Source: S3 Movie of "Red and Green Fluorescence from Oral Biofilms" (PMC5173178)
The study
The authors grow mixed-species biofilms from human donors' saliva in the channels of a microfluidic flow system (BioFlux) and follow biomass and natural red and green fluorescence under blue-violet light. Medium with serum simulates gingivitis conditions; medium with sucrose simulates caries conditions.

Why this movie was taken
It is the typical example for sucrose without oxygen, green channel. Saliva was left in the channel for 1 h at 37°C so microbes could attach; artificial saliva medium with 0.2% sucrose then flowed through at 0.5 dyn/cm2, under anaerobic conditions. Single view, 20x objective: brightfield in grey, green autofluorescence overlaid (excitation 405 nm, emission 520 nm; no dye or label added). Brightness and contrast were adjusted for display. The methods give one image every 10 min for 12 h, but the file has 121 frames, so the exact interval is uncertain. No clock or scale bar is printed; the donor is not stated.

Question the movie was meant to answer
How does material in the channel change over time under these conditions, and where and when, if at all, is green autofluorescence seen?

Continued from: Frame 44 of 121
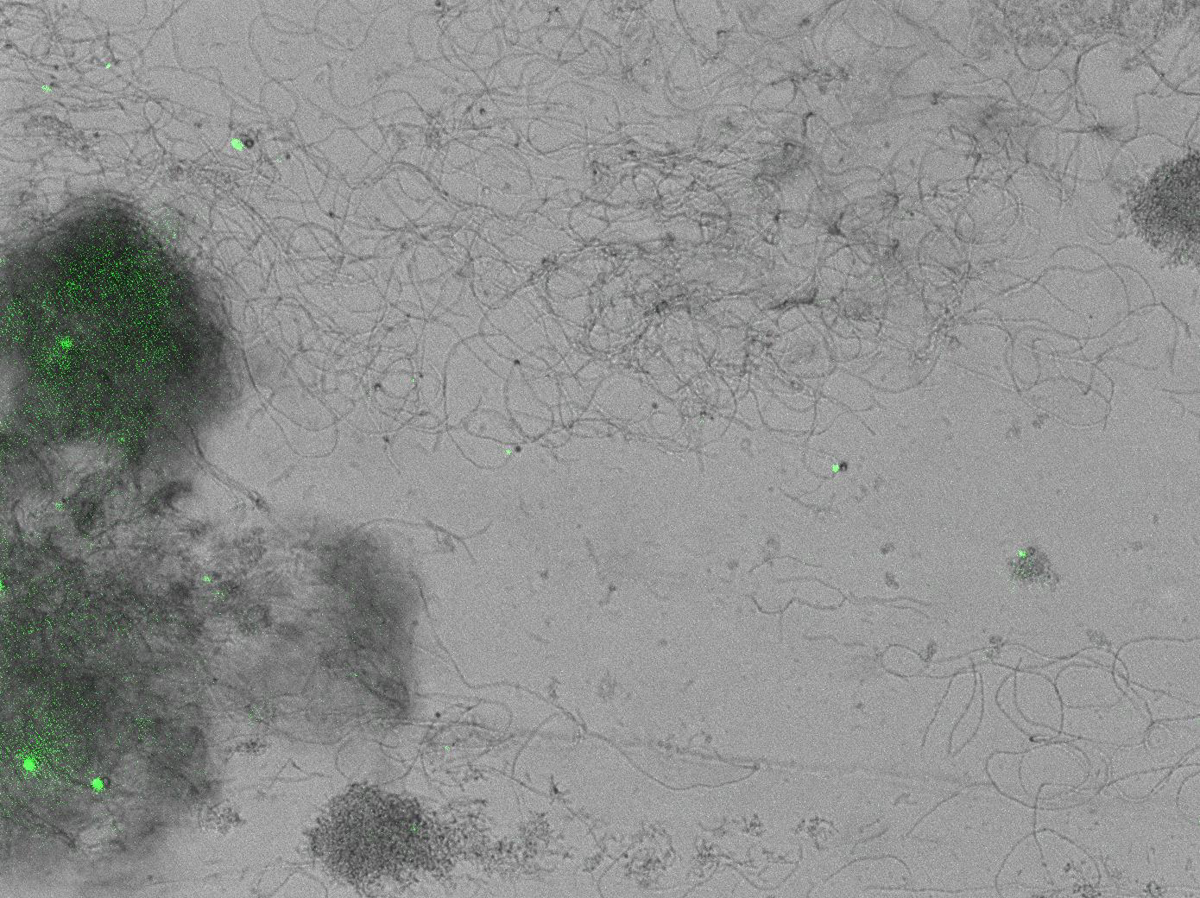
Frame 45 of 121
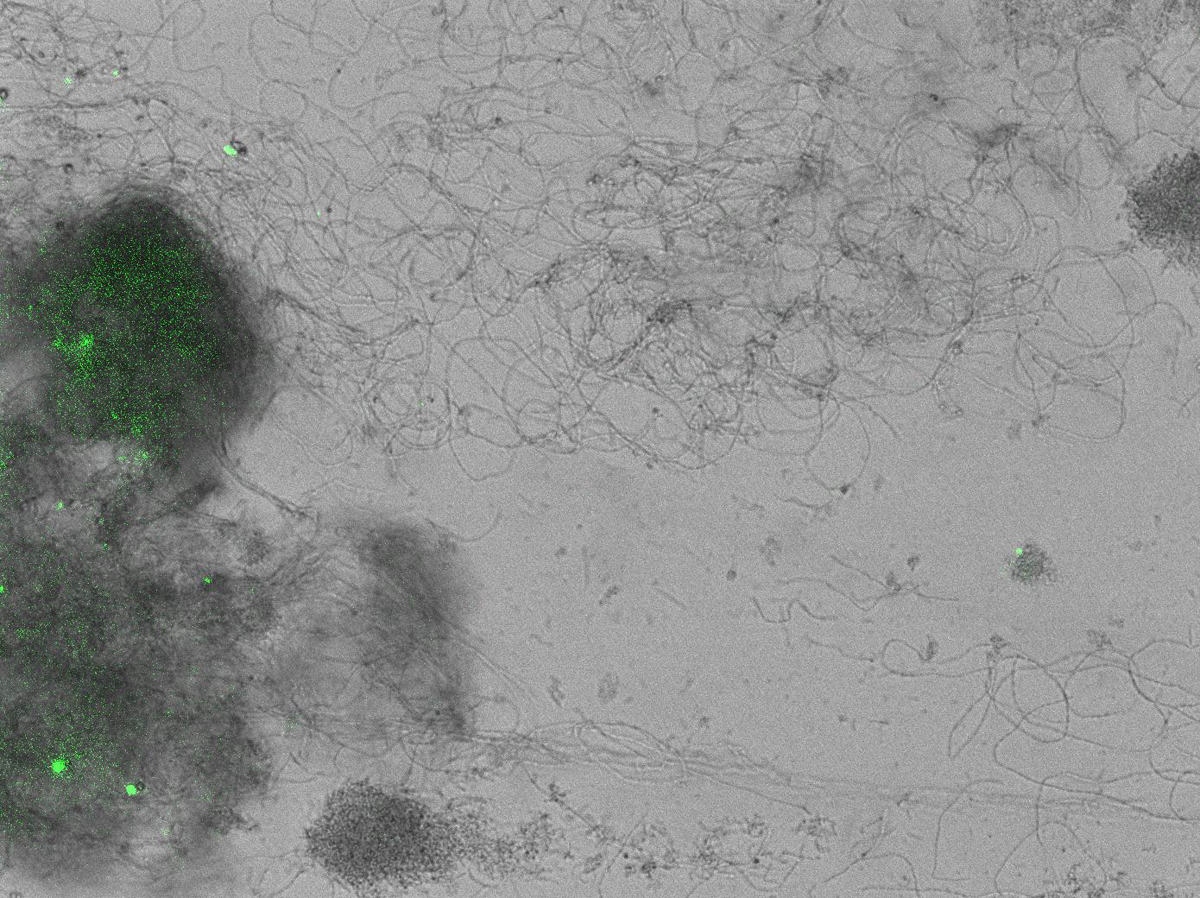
The imported biofilm is now being stretched as it creeps downstream. Its leading lobe advances furthest, reversing the earlier order and weakening my compression reading, while the bright patch inside the upper lobe moves only about two-thirds as far as that lobe's front. Between the lobes, curved strands now fan out in parallel, and long cables trail from the leading lobe in the expected flow direction. Filaments, probably with unseen matrix, seem to carry the load and let the mass yield without breaking, as viscoelastic biofilms do elsewhere.

The resident cells keep their grip: the granular cluster's green points and the lower-left colony barely move. Mesh strands ahead of the upper lobe bunch and straighten, probably pushed or pulled by it.

Diffuse green moves with the upper core, yet its optically dense downstream rim and the leading lobe remain almost dark. Thickness alone therefore explains less than I suggested; composition or flavin redox state may differ. Some filament-bound emitters faded or left, so their signal remains transient.

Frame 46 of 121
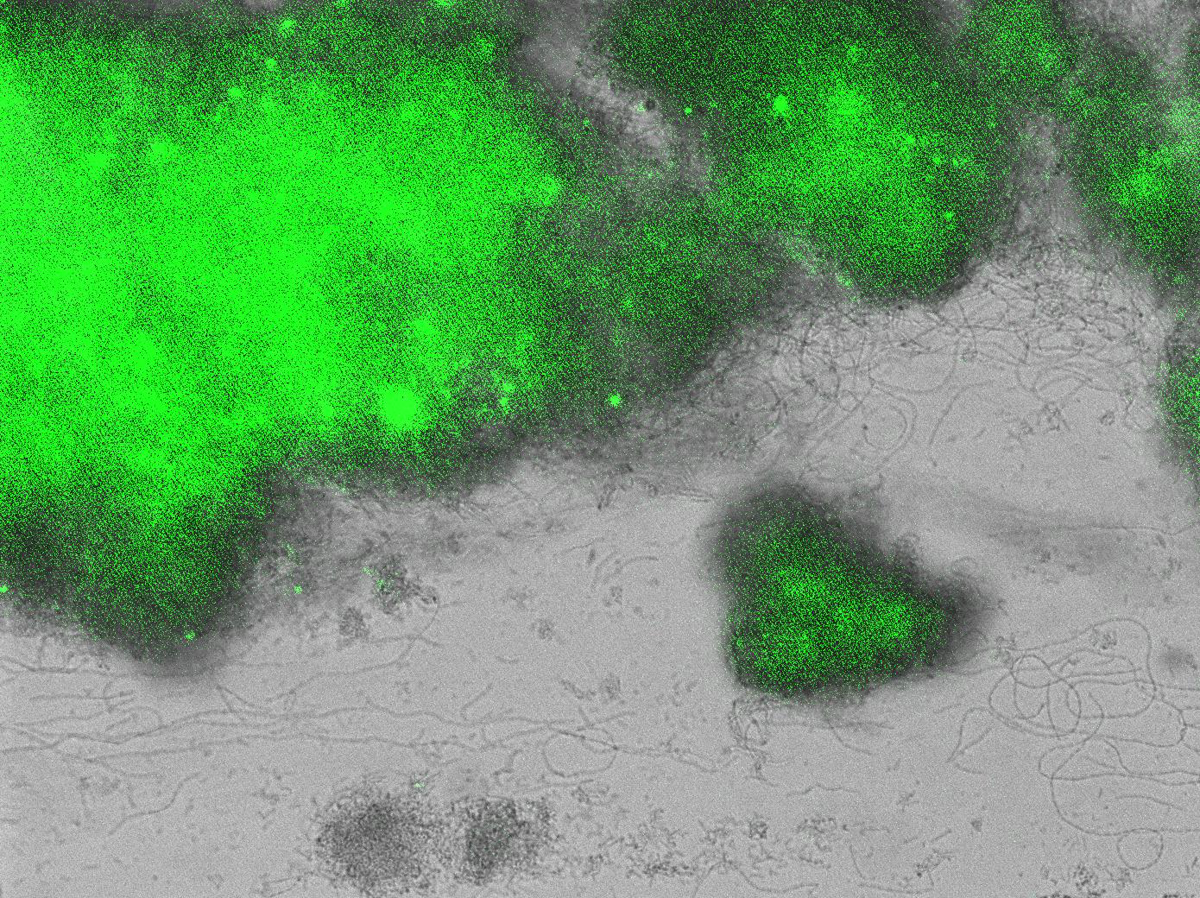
The imported biofilm has surged downstream, or been replaced by a larger piece from the same upstream source. Within one frame, thick lobes fill the upper channel while those at lower left vanish, too fast for growth; "without breaking" held only briefly. A separate lobe now sits downstream, perhaps the former leading lobe, though its identity is uncertain.

Shear and contact test the residents again. The lower-left colony holds its place but is paler and thinner, so it lost outer cells while its anchored layer survived. A denser granular clump now sits just downstream, where the colony's loose tail lay; it may be a piece torn from the colony or a new capture. Loops in the lower right stay put, and the mesh persists at the lobe margins. Strands where the lower lobes lay run parallel to flow, probably drawn out by the passing mass.

Green emission is now intense across the thickest core and present in every large lobe, while the compact resident colony remains dark. This strengthens the link to thick biomass, probably through many weak emitters stacked in depth. Since this material is newly arrived, the jump does not show new fluorophore synthesis here, and display saturation hides differences within the core.

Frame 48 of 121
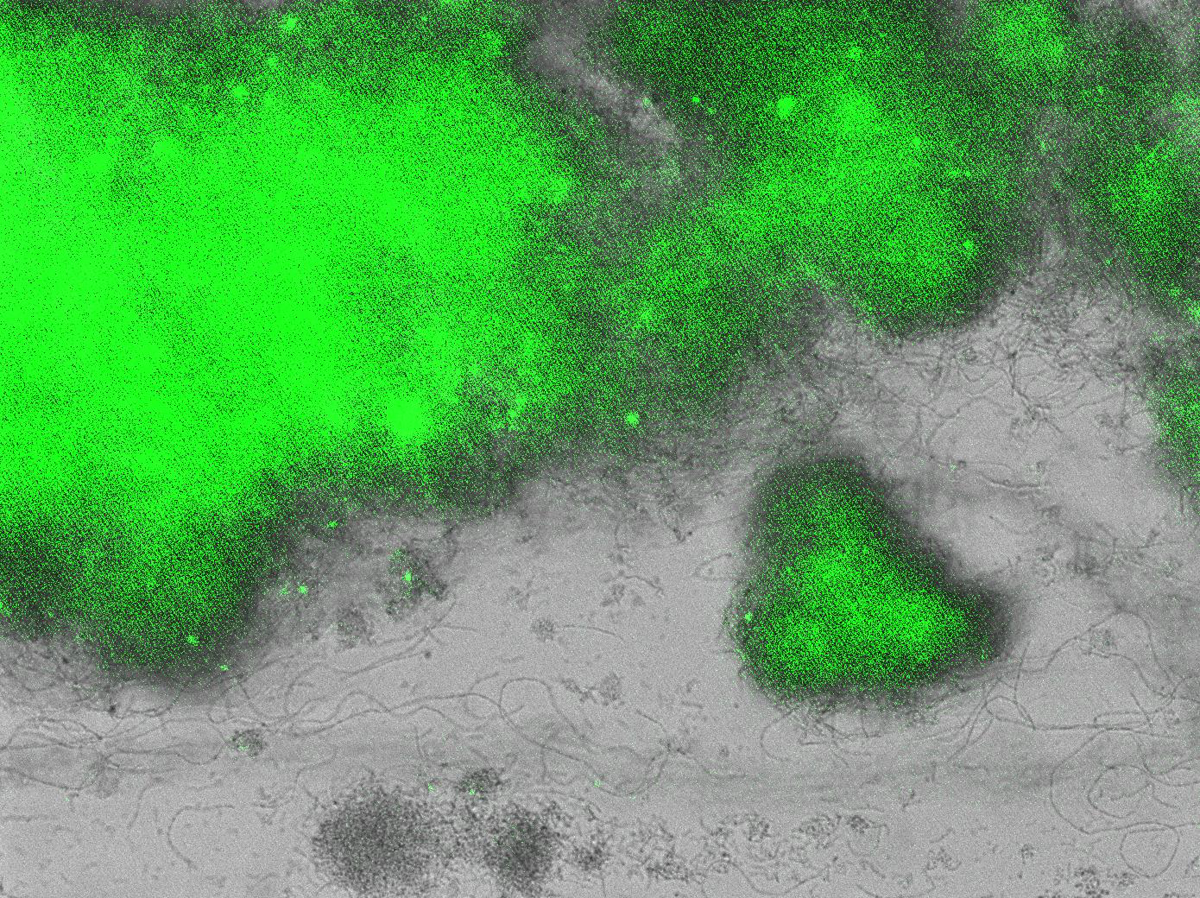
The large biofilm has slowed from a surge to a slow spread, and the same lobes now emit more strongly. Its core hardly moves, while its free margin pushes farther out into the open channel than it does downstream, so swelling, division or slumping of a soft matrix probably adds to the pull of flow. The isolated lobe slides downstream while its apex extends toward the main mass, perhaps through deformation, capture or division.

Because these lobes can be followed, arrival of new material no longer explains the whole gain in green. They also let less light through, so thickening contributes. The jump comes mostly in the last step, however, and areas of equal opacity look greener too, so an exposure change or more oxidised flavin may add to it. Open surface and the compact colony stay nearly dark.

Filaments keep remodelling: straight strands become wavy, probably by slackening or growth, and defocused streamers run along the flow. The lower-right loops have partly dispersed, so they were less anchored than I said. The resident colony holds while the clump beside it shifts downstream and other clumps lodge nearby, consistent with capture.

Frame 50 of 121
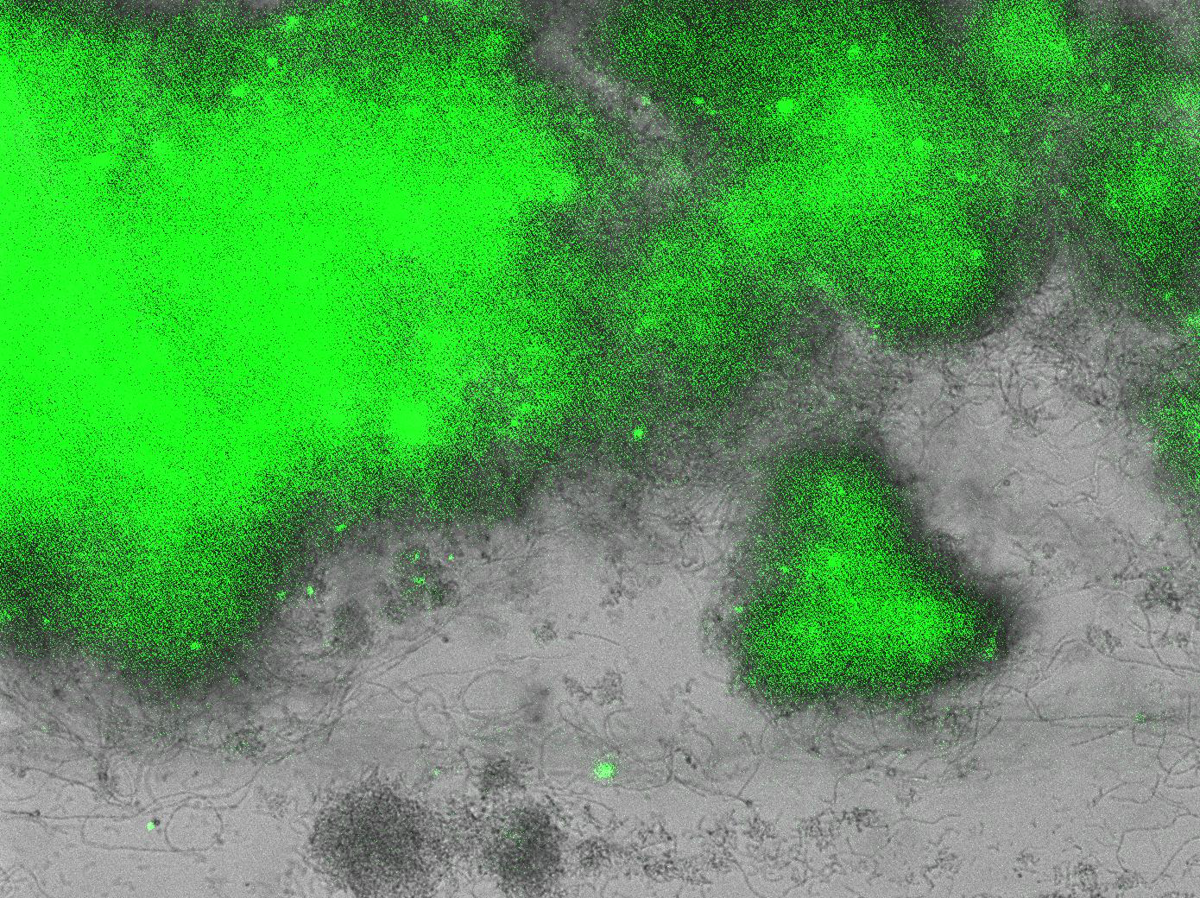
The large biofilm's spread into the open channel is now dying away. Its free margin still moves both outward and downstream in the first step, then almost stops, while emitters deeper in the downstream lobe hardly move at all. The mass may have come to rest against its own attachments, or swelling and slumping may have run their course.

Filaments bunch into a denser oblique fringe around the advancing lower lobe, probably swept together as it moves. The isolated lobe keeps its base while its apex broadens, and filaments thicken the gap to the main mass, which could bind the two.

Green rises modestly again in the downstream, lower and isolated lobes, but not along the core's upper rim. The gaining lobes also let less light through, and areas of equal opacity are no greener than before, so added thickness is enough to explain the gain without more oxidised flavin. The compact colony stays in place with its neighbouring clump and remains almost dark. A starburst-like emitter appears upstream and then, if it is the same body, far downstream, so it is probably passing material.

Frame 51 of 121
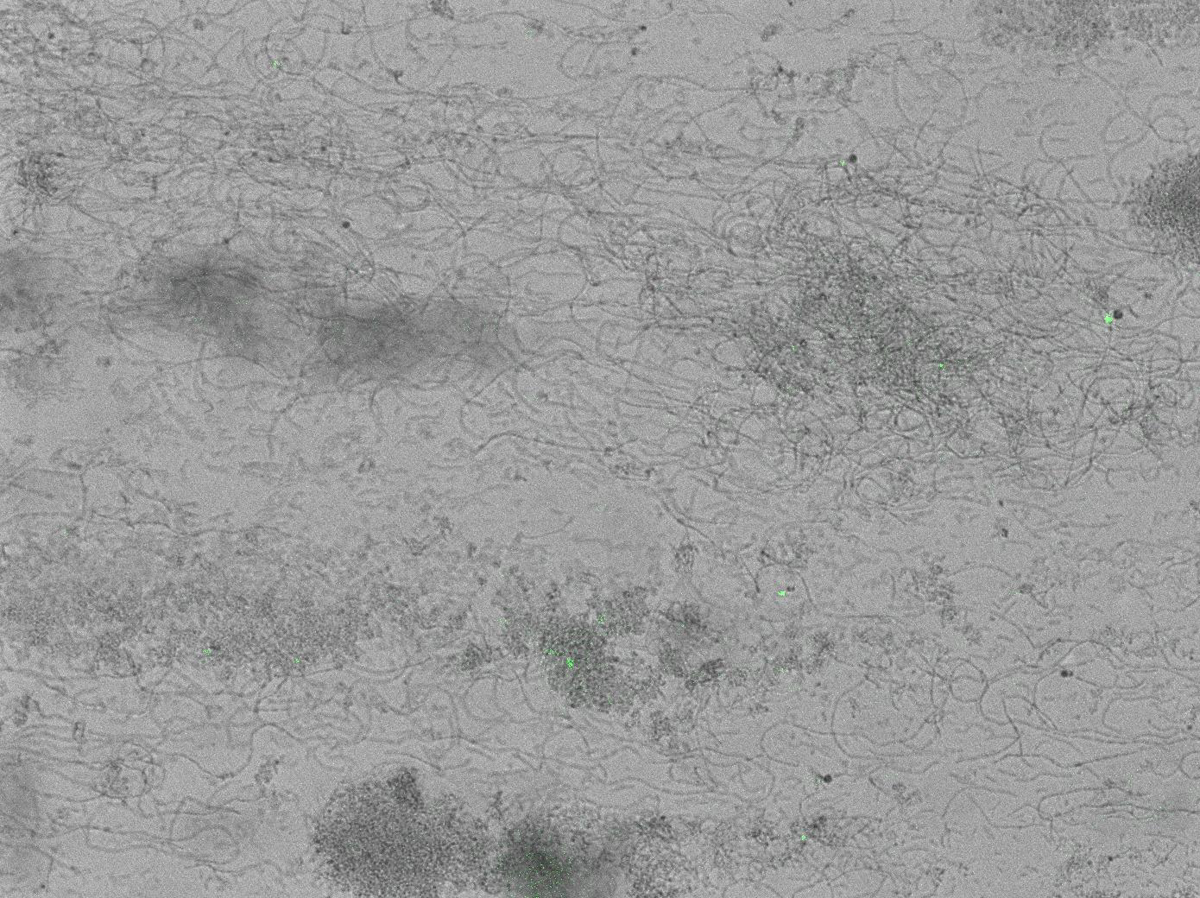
The large biofilm has detached almost completely, probably within this single interval, leaving the founders' layer exposed. Its thick lobes and the isolated lobe are gone, and the isolated lobe's site holds only filaments and small clumps, so adhesion to the surface or to this layer probably failed before the mass itself tore apart. Greater thickness raises drag on a limited set of bonds, and the recent sideways spread may have been loosening as much as growth; "held at its base" was too strong.

Low-lying cells withstand this far better. The filament net persists, many strands running along the flow, with a denser granular tangle where an upper lobe lay, perhaps residue. The compact colony's left half stays put; its right half is overlaid by a defocused mass. A granular cluster now sits in formerly open surface, probably displaced or captured.

Diffuse green left with the thick biomass, so the emission belonged to that material. Only isolated points and faint signal in the defocused mass remain, while the compact left half is still dark.

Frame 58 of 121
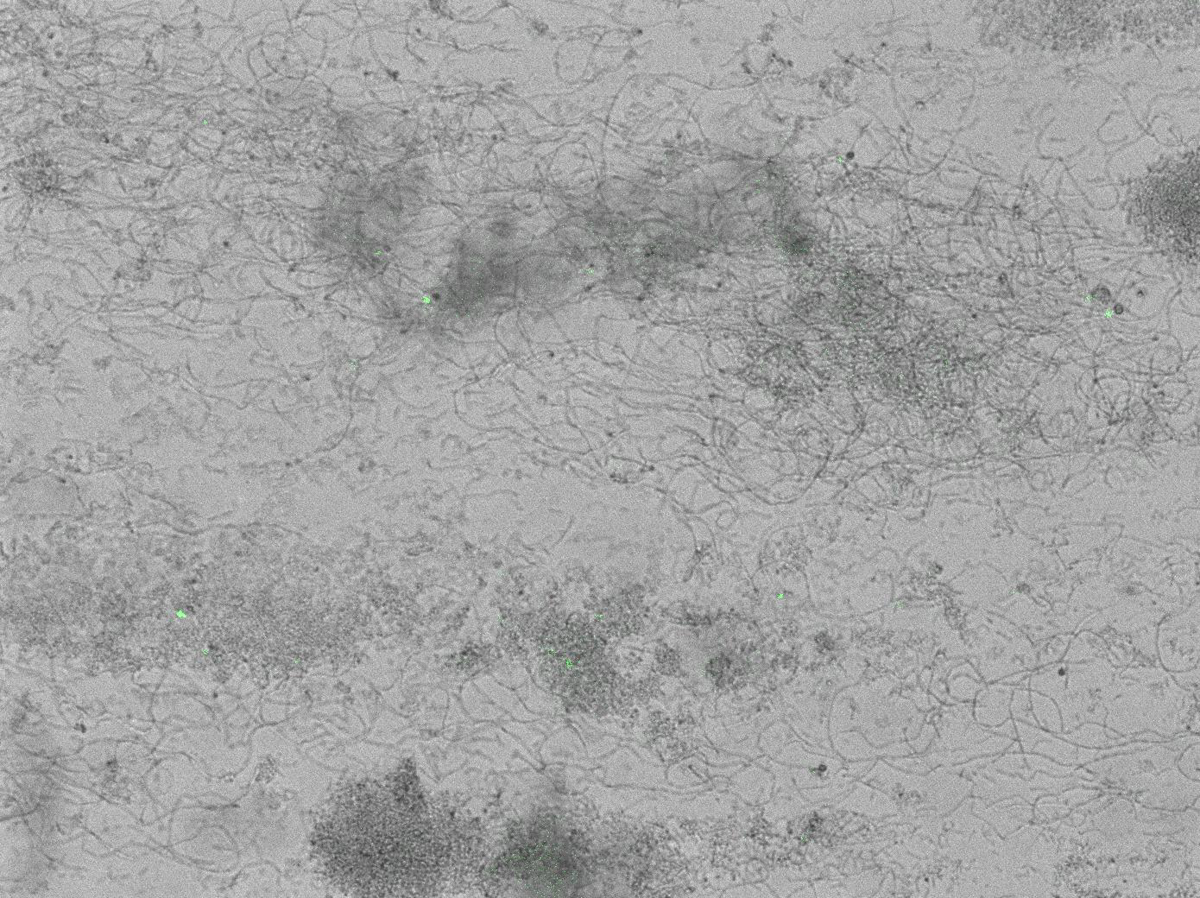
The community has moved from wholesale loss into a quieter phase, held together by the filament net. A defocused mass lodges across the upper net within one frame, its downstream end meeting the granular tangle. In the next frame much of it slides a little farther downstream and packs against the tangle, then it locks in place for the rest of the interval. It may be the earlier upstream streamer displaced and reshaped, or a fresh arrival; either way, this is capture rather than division. The tangle and its crossing strands probably act as a snag, with perhaps glucan or coaggregation bonds helping, so biomass left after a detachment can reseed a thicker layer.

The residents hold their places. The compact colony, the clump beside it, the granular clusters and the right-edge colony stay put without clear expansion; acid, limited nutrients or simply the short interval could explain that.

Green remains mostly in points: an emitter beside a dark body arrives with the mass and stays, and another lodges later in the lower-left granular band. Faint haze in the thick masses fluctuates without a trend, so sustained new emission is not shown.

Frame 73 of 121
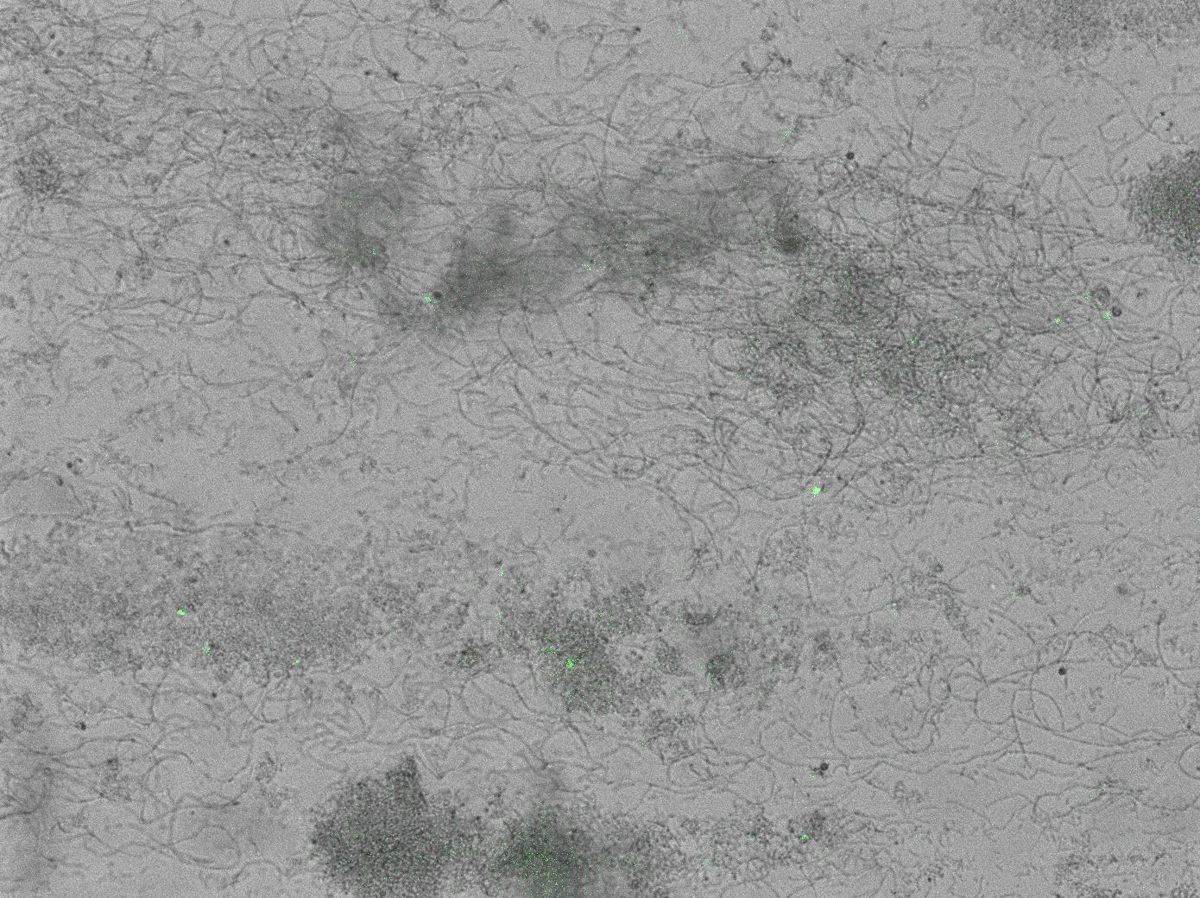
The community has nearly stopped changing: it neither visibly grows nor sheds. Individual filaments keep almost the same loops, the captured mass stays lodged across the upper net, and the compact colony keeps its outline and density. An equally long stretch earlier nearly tripled that colony's width, so my "short interval" explanation for its lack of expansion now looks weak. Deformation and detachment have stopped as well, so drag has probably fallen, perhaps because biomass blocks the channel or flow has ended, and nutrient supply would fall with it. In this study's serum-fed and aerobic sucrose films, the attached layer also freezes partway through, which makes acid from sucrose under anaerobic conditions a less complete explanation. Acid, local exhaustion of nutrients or firmer bonding may still contribute. Occasional emitters arrive and leave, so transport has not ceased entirely.

Green points persist in the central granular cluster, and the clump beside the compact colony keeps its faint green. Both signals fluctuate without a lasting gain, and the dense compact colony remains nearly dark. Some resident material therefore retains local emission, but a progressive community-wide rise is not shown.

